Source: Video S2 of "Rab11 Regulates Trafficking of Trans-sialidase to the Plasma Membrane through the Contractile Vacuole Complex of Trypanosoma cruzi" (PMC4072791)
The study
The authors use tagged and mutant forms of the small GTPase Rab11 in T. cruzi, the parasite that causes Chagas disease, to test what Rab11 and the contractile vacuole complex (a bladder plus surrounding tubules and vesicles, the spongiome) do in osmotic responses and in the traffic of surface proteins.

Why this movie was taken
It is part of the osmotic stress experiments; a companion movie shows hyposmotic stress. Live epimastigotes overexpressing GFP-TcRab11 (green, a marker of the contractile vacuole bladder) are stuck to glass with poly-L-lysine and bathed in hyperosmotic buffer (650 mOsm, with mannitol). Single panel, green over a grey transmitted-light image. Images were taken every 1 s with a 60x objective; when the buffer was added relative to the first frame is not stated. The bar is probably 10 µm, as in the matching figure.

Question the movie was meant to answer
Does the GFP-TcRab11-labelled compartment change in shape, size or number under hyperosmotic conditions, and if so when and how?

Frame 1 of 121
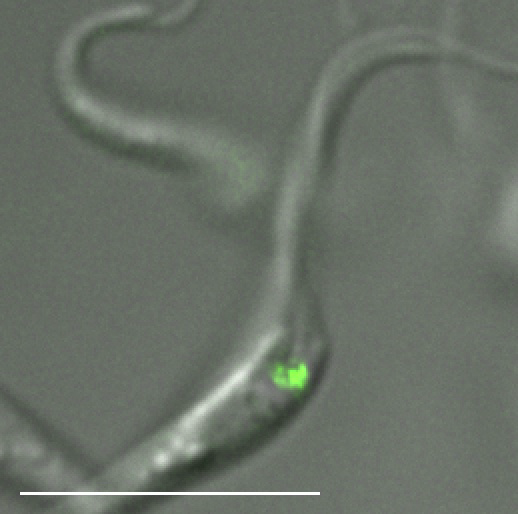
This epimastigote controls its water content with a contractile vacuole complex beside the flagellar pocket, the membrane invagination from which the flagellum emerges. From other work, the spongiome's tubules and vesicles collect fluid and feed the bladder, which swells and then discharges toward the pocket, in cycles of roughly a minute. Water is thought to follow osmolytes into the complex through an aquaporin. GFP-TcRab11 marks the bladder membrane, so it reports the shape of the compartment, not its fluid content; Rab11 is also a trafficking GTPase, so labelled membrane may include transport carriers.

Mannitol at 650 mOsm draws water out of the cell. The test is whether the bladder, which normally expels water, shrinks, stops cycling, fragments or is otherwise remodelled when water must be kept.

At this moment the labelled membrane is gathered in one compact, two-lobed cluster near the flagellar base, about 1.2 µm across if the bar is 10 µm. One lobe is dense and the other fainter, with a notch between them, and no single wide, round lumen is resolved. The bladder could be partly collapsed, between fillings or simply lobed. Because the time of buffer addition is unknown, this may already be a stressed state. The neighbouring parasite's faint signal is out of focus and uninformative.

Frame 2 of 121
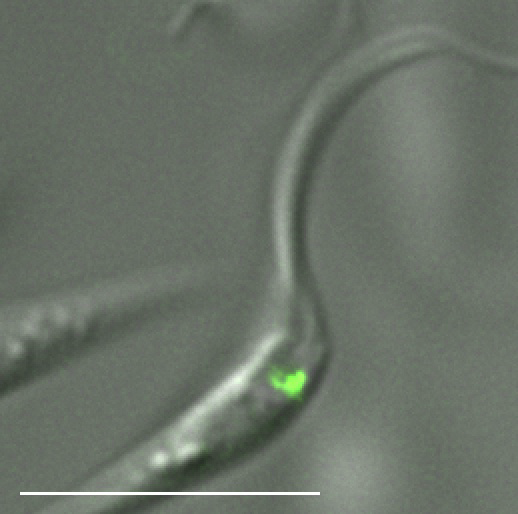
The bladder membrane holds together as one compact unit near the flagellar base over this nominal one-second step. GFP-TcRab11 still marks a dense lobe joined to a fainter one, with a similar overall width, and no separate labelled vesicles or widening lumen appear. The fainter lobe now looks more like a thin arm and the notch is more open. The membrane may be flexing, as a slack, underfilled bladder would, but a slight tilt or focus shift in a living cell could give the same change, so I would not yet call it remodelling or discharge.

The parasites are motile: the held cell's flagellum shifts its curve while its body stays in place, and unattached neighbours have swum out of and into view. The flagellar motors therefore have ATP, though this says nothing about tolerance of hyperosmotic buffer, because the buffer may not yet have been changed. Nothing here yet shows how the bladder responds to water loss.

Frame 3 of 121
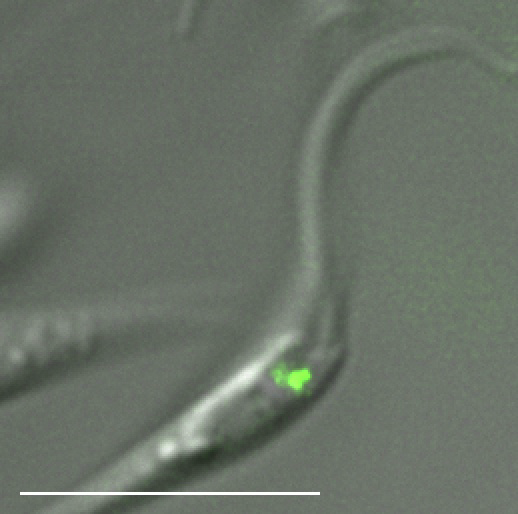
The bladder shows no sustained change: GFP-TcRab11 marks one compact cluster near the flagellar base, with a dense lobe and a fainter, grainy one. The thin arm that joined them has dimmed into a patchy link. This could be the start of a separation, but the arm's brief appearance fits flexing or tilting membrane better than progressive remodelling.

The cell itself moves more than before. Its flagellar base and anterior body swing sideways by about half a micrometre, and the refractile granules further back shift too, so the poly-L-lysine hold is incomplete and the beating flagellum probably drags the body. The bladder moves less than its surroundings, but this may only mean that the two channels were recorded at slightly different moments.

The faint diffuse signal outside the cell is probably an out-of-focus neighbour, not bladder contents, since the tag marks membrane.

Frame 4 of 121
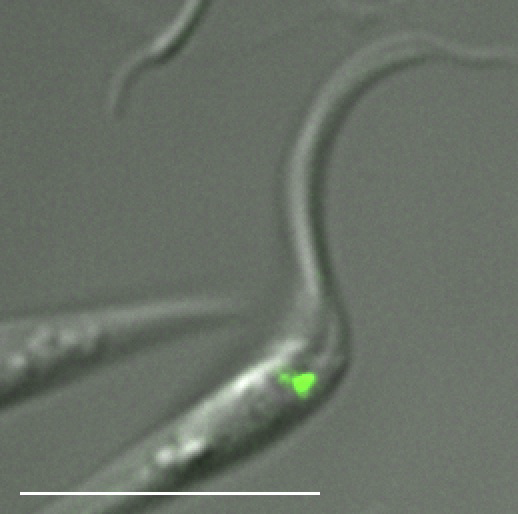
The bladder remains one connected compartment: the link that looked patchy a second ago is again a continuous thin bridge between the dense and fainter lobes. This weakens the idea that the lobes were separating, and fits a slack membrane flexing or rocking through the focal plane. The dense lobe is now a smoother wedge and the fainter one a smaller knob, but the cluster's overall span is nearly unchanged at about 1.2 µm. Membrane could be passing from the small lobe into the large one, though one frame cannot distinguish that from tilt. GFP-TcRab11 signal looks saturated in the dense lobe, so a small fluid-filled lumen there could be hidden.

The flagellum has changed its bend again, and the bladder shifts about 0.2 µm, probably carried by the moving anterior body. The diffuse signal outside the cell has gone, which supports its origin in a passing, out-of-focus parasite. No lasting osmotic response is evident yet.

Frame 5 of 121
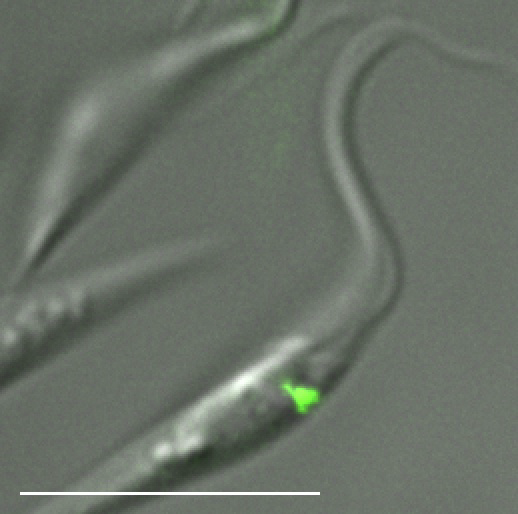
The bladder is still one connected compartment, with no sign of fragmenting or swelling. The small knob seen a second ago is now a narrow, tapering arm that merges into the broad, angular dense lobe. This is much like the arm in the second frame, so the membrane seems to move back and forth between similar shapes, as a slack bladder or one rocking with the cell would. An attached spongiome tubule carrying GFP-TcRab11 could also look like this arm, but that is a guess.

The flagellum gives the larger change: its bend near the base opens and the anterior cell straightens, while the granules further back barely move. The bladder shifts about half a micrometre, probably carried by this bending rather than moving on its own. Faint diffuse signal returns outside the cell as another parasite swims in, again fitting an out-of-focus or moving neighbour. No osmotic response can be separated from motility yet.

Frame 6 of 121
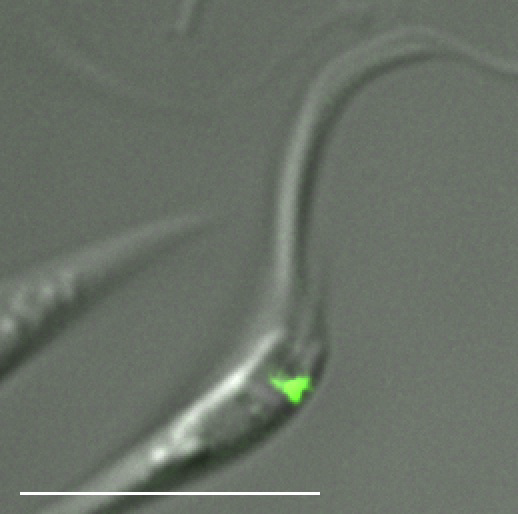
The bladder rides through a strong flagellar bend without splitting, swelling or collapsing. Within a second the flagellum swings about 3 µm sideways and the anterior cell, which had straightened, now folds sharply just ahead of the bladder. In trypanosomatids bends usually travel from tip to base, but one image per second is too slow to show whether this one did.

GFP-TcRab11 still marks a dense, angular lobe with a tapering arm. The bladder shifts about 0.4 µm while the granules further back stay put, so the bending anterior end probably carries it. The arm is slightly broader, with a faint fringe along one side, perhaps slack membrane or an attached tubule coming into focus, or blur from movement. The arm has kept its direction despite the sharp bend, so rocking alone explains its changes less well. The passing neighbour and the diffuse signal have gone together, again linking the two. A bladder response to water loss is still not evident.

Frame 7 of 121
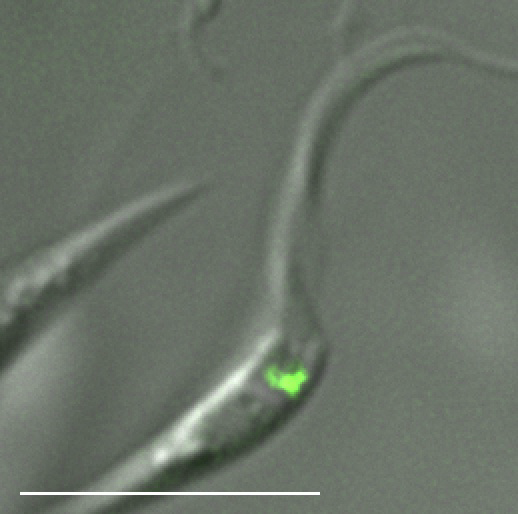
The bladder flexes again without fragmenting, and this time the cell around it is almost still. The flagellum keeps its sharp bend with only a small shift near its base, and the anterior body barely moves, yet the GFP-TcRab11 membrane changes from a wedge with a tapering arm to a blunter, two-lobed shape with a notch facing the flagellar side. The lobes stay joined and the cluster's span is about the same, so membrane is probably being rearranged within a slack, underfilled compartment. The notch could be a small unlabelled lumen or a fold, but it is too small to tell.

The bladder also shifts about 0.3 µm toward the flagellar base. Whole-cell bending explains these changes less well than before, although a delay between the two channels or a slight focus change still could. The notched form resembles the first frame, which favours reversible flexing over a progressive response to water loss. The tapered neighbour slides sideways by about 1 µm, so it remains motile or loosely held.

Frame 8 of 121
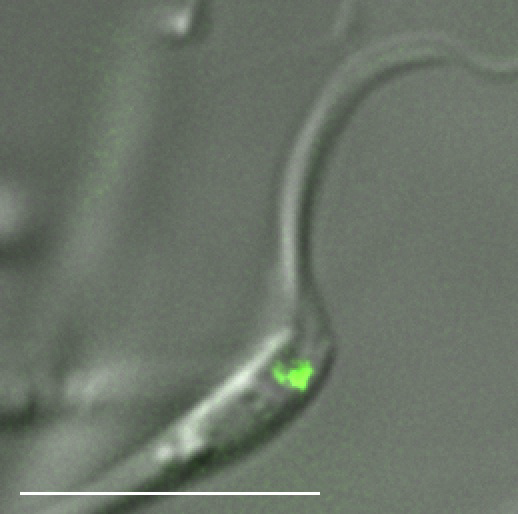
The bladder keeps its two-lobed form for another second, still joined, with no fragments or widening lumen. The dense lobe is rounder and the fainter one hangs on by a narrower neck, while the overall span is nearly unchanged. This is within the flexing already seen, so it is not yet a response to water loss.

The bladder moves about 0.3 µm in the same direction as the anterior edge and flagellar base, so here the cell carries it. Two granules further back now look more distinct from each other, which suggests that the body has rolled or shifted slightly in focus. Such a roll could also account for the changed lobes, so internal rearrangement is less secure than I suggested a second ago.

The tapered neighbour has left its position, and blurred parasite bodies now lie nearby. Faint GFP-TcRab11 signal follows one elongated blurred body, again fitting an out-of-focus cell. Motility clearly continues under these conditions.

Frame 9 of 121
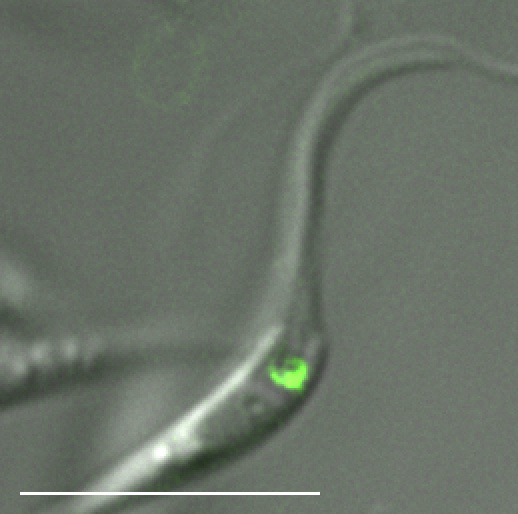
The bladder now shows its first hint of a lumen: GFP-TcRab11 outlines a cup, thick on the side away from the flagellum and thinner along two rims that curve around an unlabelled pocket of roughly 0.4 µm. Membrane around a small fluid space would look like this, and the notch seen two seconds ago may have been the same pocket. A folded, slack bladder or lobes turned by a slight roll would also fit, and the granules further back again change in sharpness.

The cup ends a slow broadening: over the last five seconds the labelled outline has grown by roughly a quarter, mostly across its short axis, which goes from about 0.9 to 1.1 µm while the long axis changes little. The bladder may be starting to fill and unfold, but more of its membrane coming into focus would also broaden the outline, and nothing ties this to osmotic stress.

The flagellar base and anterior edge swing back by about 0.3 µm, and the bladder follows slightly. A granule-rich parasite has moved in beside the cell. The faint signal beyond the flagellum now forms a broad ring, probably another parasite's bladder far out of focus.

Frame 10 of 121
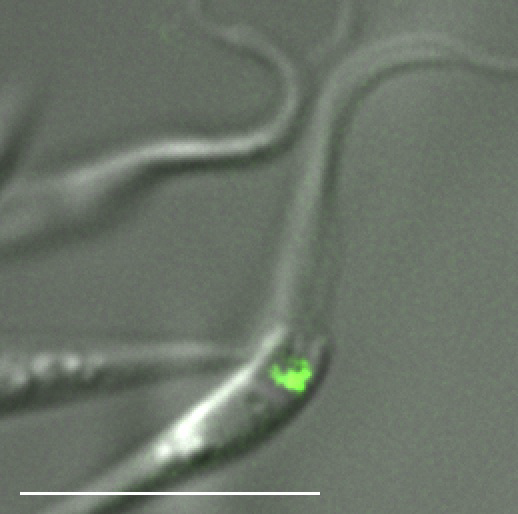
The bladder keeps a notched, partly open form, but its membrane now looks more ragged: the cup's pocket has shrunk to a notch, a tiny unlabelled spot shows inside the denser lobe, and short GFP-TcRab11 projections stand along the flagellar side. The labelled outline is still slightly broader than a second ago, so the bladder has not visibly emptied. A slack, folded membrane opening at several places would look like this, and so would a small roll of the cell: one granule further back stays put while the patch beside it becomes broader and brighter. The cup is therefore weak evidence for filling, and its change of shape is not evidence for discharge. The projections might be attached tubules or carriers, but none separates.

The held cell's flagellum leans by about half a micrometre along its shaft, with its base nearly fixed. A neighbour's anterior end and hooked flagellum come into view, and the granule-rich parasite shifts about 0.5 µm, so motility continues. No osmotic response is evident yet.

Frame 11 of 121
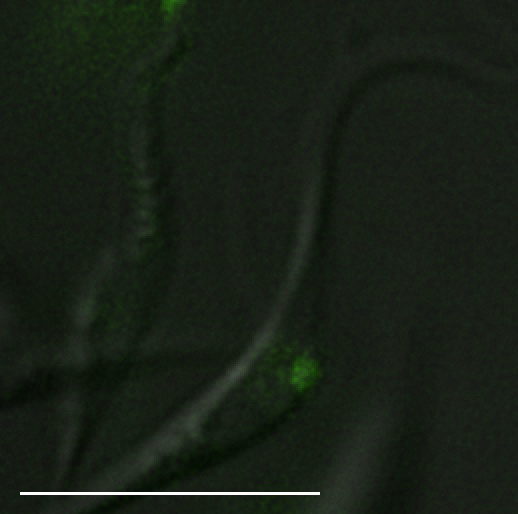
The labelled bladder is now a rounder spot of about 1 µm, with a faint, grainy GFP-TcRab11 haze extending toward the flagellar base, in place of the ragged cluster. The transmitted-light image dims about fourfold in this one step and the granules lose contrast, so illumination or display and focus have changed, and the weaker signal cannot be read as membrane loss or discharge. The rounding may likewise be defocus. The haze could be out-of-focus bladder membrane, spongiome or Rab11 released into the cytosol, and only its persistence would separate these. The spot is no longer saturated, yet no clear lumen is resolved inside it.

This break is probably the moment when mannitol buffer was added. The companion movie of hyposmotic stress dims and blurs in the same abrupt way after its first eleven frames, as expected if each cell was first recorded at rest, its buffer changed and the recording resumed. On that reading the first ten seconds are this cell's own baseline, water loss is only now beginning, and an unknown time may have passed during the step. No label confirms it.

The flagellar base has relaxed from its sharp bend into a smooth curve, and the spot lies about 0.4 µm farther from the flagellar side. The hooked neighbour has gone and other parasites have come in, so motility persists. Bladder comparisons across this step are unsafe.

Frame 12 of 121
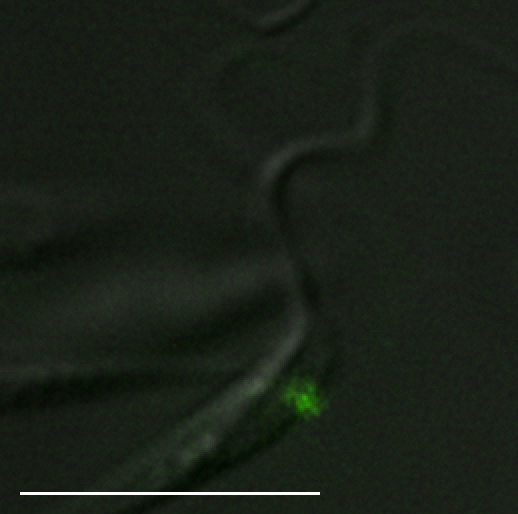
The bladder is again a compact, uneven GFP-TcRab11 cluster, slightly elongated obliquely, with a brighter core and a ragged fainter side facing the flagellum. The haze that reached toward the flagellar base has mostly gone. That weakens the idea that Rab11 had been released into the cytosol and favours bladder or spongiome membrane lying out of focus. Faint grainy signal along the granule-bearing body could be a small non-bladder pool of Rab11, but it is close to the noise. No lumen or detached vesicle is resolved, and the image remains dim, so brightness still cannot be compared with the first ten frames.

The flagellum has gone from a smooth curve with one distal bend to an S-shaped wave of several tight bends, so its dynein motors are still working. The bladder moves about 0.8 µm along with the adjacent cell edge, and is therefore probably carried by the body. The labelled neighbour has left. No osmotic response can yet be separated from this motion.

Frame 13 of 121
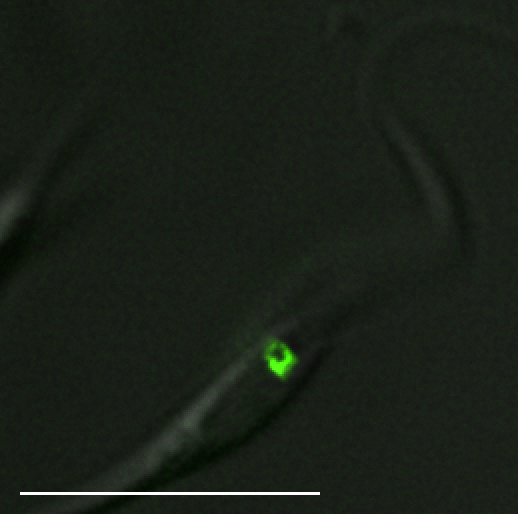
The bladder now shows its clearest lumen so far: GFP-TcRab11 forms an apparently closed ring, thick and saturated on one side, around an unlabelled space of about 0.4 µm, as expected for membrane enclosing fluid. A bladder that takes around a minute to fill is unlikely to have made this lumen in one second. The space was either present earlier but unresolved, as the similar pocket in the ninth frame would allow, or it opened during an unrecorded pause two frames ago, when the imaging changed. The thick side may be folded membrane or adjoining spongiome.

The ring is about 1.0 by 1.3 µm, so it shows neither clear swelling nor collapse. GFP returns strongly while the transmitted light stays dim, which suggests that the bladder had mainly been out of focus for two frames, not that it had lost Rab11.

The flagellum replaces its tight S-shaped wave with a broad sweep, and the bladder shifts about 1.5 µm with the moving anterior body. The cell remains motile, but no osmotic response is established.

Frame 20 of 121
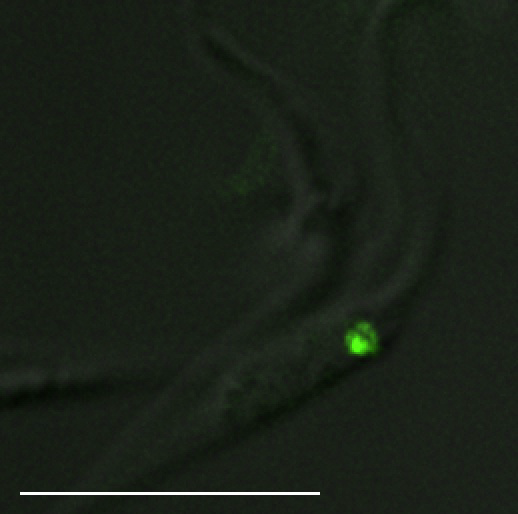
The bladder holds a stable lumen for about five seconds, then loses its simple ring form over the last two. GFP-TcRab11 surrounds an unlabelled space of roughly 0.4 µm that barely changes while the flagellum beats and the body shifts, so this is now convincingly a fluid-filled compartment and not a chance fold. The dense side stays on the far side from the flagellum, probably folded bladder membrane or closely packed spongiome.

The ring then becomes irregular, with thin spurs and small gaps, and ends as a rounder spot about 1.1 µm across: a dense lobe beside a fainter, mottled remainder with a narrow dark cleft. Partial emptying or crumpling of the bladder could produce this, as could water loss. However, the anterior body moves about 1 µm in each of these two steps and the flagellum bends sharply near its base, so roll or defocus is equally plausible. No vesicle separates. Failure of the ring to return once the cell settles would favour real collapse.

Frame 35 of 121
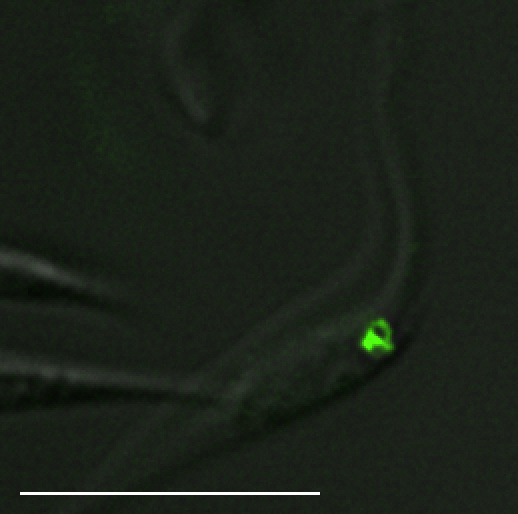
The bladder has not collapsed: after one more second, in which the whole compartment fades and blurs, its ring is back and then persists to the end of this interval. GFP-TcRab11 again surrounds an unlabelled lumen of about 0.4 µm, so the mottled spot at frame 20 was probably the same compartment rolled or out of focus, as its return once the cell settled suggests.

A dense, roughly triangular mass stays on the side away from the flagellar base, with a short spur toward the cell edge. The mass is not simply solid, however. When the cell tilts at frame 28, a faint arc of label runs from it to the spur and closes off a small darker patch, and by frames 32–35 a notch with faint label across it lies in the same place. A second, dimmer chamber may already be folded or lying out of focus beside the first.

The original lumen shows no sustained filling or shrinkage over these roughly 13 seconds, and no vesicle separates. This would fit slowed cycling when the cell must retain water, but it is only a fraction of a roughly one-minute cycle and there is no untreated comparison. Flagellar beating and swimming neighbours show that motility continues.

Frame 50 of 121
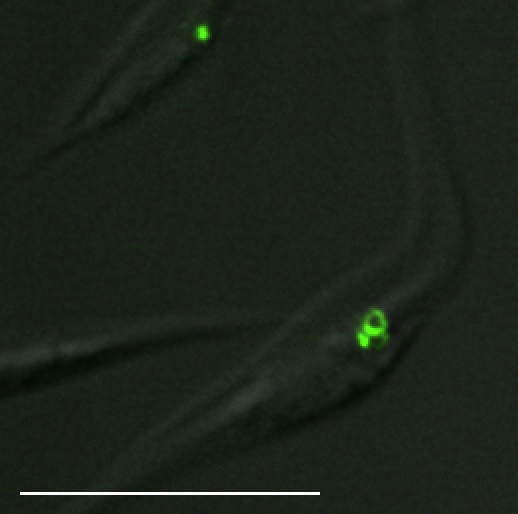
The labelled compartment becomes more subdivided: a second pocket opens beside the lasting lumen, a change that builds over many seconds. By frames 36–39 faint GFP-TcRab11 closes across the notch in the dense mass, on the side away from the flagellar base, and the pocket then persists while the cell body is nearly still, so rolling alone explains it poorly. By frame 50 the cluster is a clear ring, a fainter second ring and a bright lobe, all touching. The dense mass has thus turned partly into wall and partly into lobe.

The original lumen stays near 0.4 µm, but the whole cluster lengthens from about 1.2 to 1.4 µm and its outline grows by about a tenth. The bladder is therefore not simply shrinking as water leaves: an adjoining vacuole may be swelling, or folded bladder membrane may be opening into a chamber. The sharpest view coincides with a fresh flagellar bend and body shift, so the final shape is partly orientation.

A swimming neighbour's GFP-TcRab11 appears as one compact spot about 0.5 µm across, so subdivision is not evident in every cell.

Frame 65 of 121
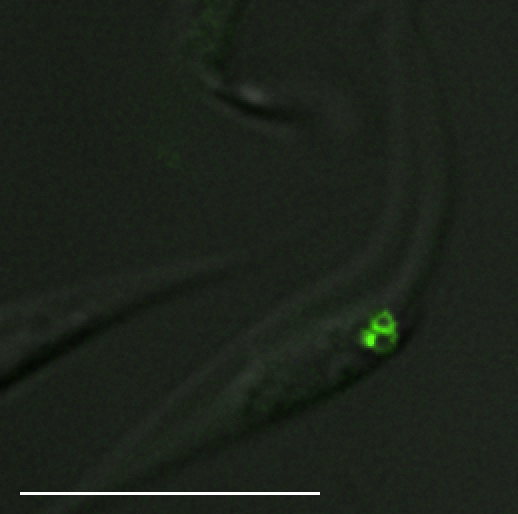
The second chamber matures into a distinct compartment, so the bladder complex now holds two lumens side by side. GFP-TcRab11 marked this chamber only faintly at frame 50, but from about frame 57 it outlines the chamber with a clearer, nearly continuous rim. The lumen widens from about 0.4 to 0.5–0.6 µm, while the original stays near 0.4 µm. Both last through flagellar bends and through a one-second blur of the whole complex at frame 64, which makes orientation alone a weaker explanation, although the brighter rim may partly reflect better focus.

The complex grows a little further, to about 1.45 µm long and about a tenth larger in outline, and the bright lobe remains attached. It is therefore being remodelled without shrinking overall, and simple collapse from water loss fits poorly. Fluid may be entering the second chamber, or passing between connected chambers, but a single optical plane cannot show whether the lumens are separate vacuoles. Neither chamber discharges visibly, and flagellar beating continues.

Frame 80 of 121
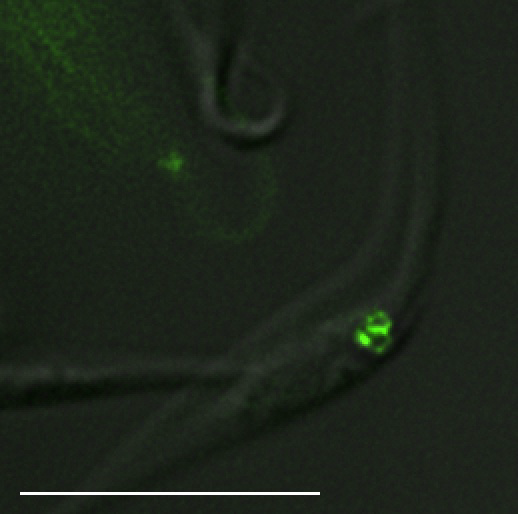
The bladder complex keeps its two-lumen form for another fifteen seconds, so the second chamber is a lasting compartment and not a passing fold. This is the safest comparison yet, because the cell body and basal flagellum hold almost the same position and bend. GFP-TcRab11 stays brightest where the chambers meet and in the attached lobe, perhaps because two membranes are pressed together there.

The second chamber stops widening, and its lumen measures nearer 0.4–0.5 µm at the end. The original ring becomes flattened and irregular, and the lobe narrows, with a darker gap beside it. Overall span remains about 1.4 µm, so neither discharge nor net shrinkage is evident; slight fluid loss, exchange between chambers or a small focus change could explain these details. No vesicle detaches.

Nearby, the faint loop of signal is unlikely to be a giant vacuole. It resembles the curled neighbour beside it, probably caught at a slightly different moment in the other channel.

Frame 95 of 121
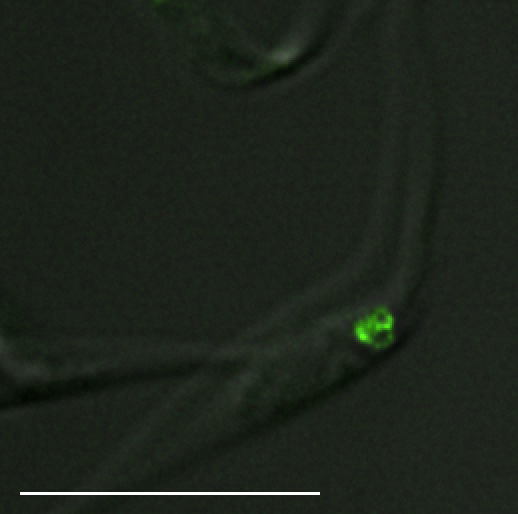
The bladder complex stays in its two-lumen state for another fifteen seconds, with neither chamber discharging, but the chambers now change in opposite directions. The original ring, flattened at frame 80, is round again by about frame 85, so that flattening was reversible; it then narrows slightly, to about 0.5 µm between opposite rims. From about frame 88 the second chamber widens from about 0.65 to 0.75 µm between its rims, and the whole complex lengthens to about 1.5 µm. Fluid may be passing from the first chamber to the second, or entering the second from the spongiome; a small change in focus could contribute.

The original lumen has now shown no fill-and-empty cycle for roughly 80 seconds, only a slow narrowing. Because refilling is slow, a full cycle should not have been missed, so slowed discharge is more plausible than at frame 35, as expected when water must be kept. Without an untreated cell, this is still only suggestive.

Only at the end does the attached GFP-TcRab11 lobe look broader and mottled, closing the gap beside it. It may be opening into another small pocket, but it must persist to count. Swimming neighbours again carry single compact spots, so a multichambered complex is not evident in all cells.

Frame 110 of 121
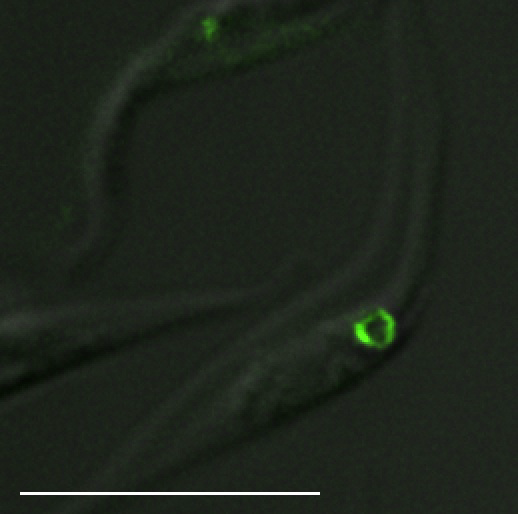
The bladder complex now reorganises into a single chamber, its largest change so far. GFP-TcRab11 still outlines two lumens at frame 99. From frame 100 the original lumen lengthens and widens while the second is pressed into a slit, so the partition between them moves before it goes; it is still a clear oblique line at frames 103–104. It then fades, and by about frame 109 one ring encloses one space of roughly 0.8 µm, nearly 1 µm between opposite rims. The flagellar base and cell body hardly move, so rolling is a weak explanation, though a small focus shift could hide a remaining partition.

The two chambers have probably fused, or unfolded into one bladder, with fluid first shifting from the second into the original. The outline grows by about a tenth, and the new lumen looks larger than the two small ones combined, so fluid may also have entered. Total GFP-TcRab11 signal does not rise, so the wall was probably made by folded membrane opening out, including the attached lobe, which is drawn into the ring as its thick side.

My suggestion at frame 95 of slowed discharge survives, but arrest does not: the bladder can still gain fluid, and this could be slow filling. No discharge is visible, and a labelled neighbour still carries only a compact spot.

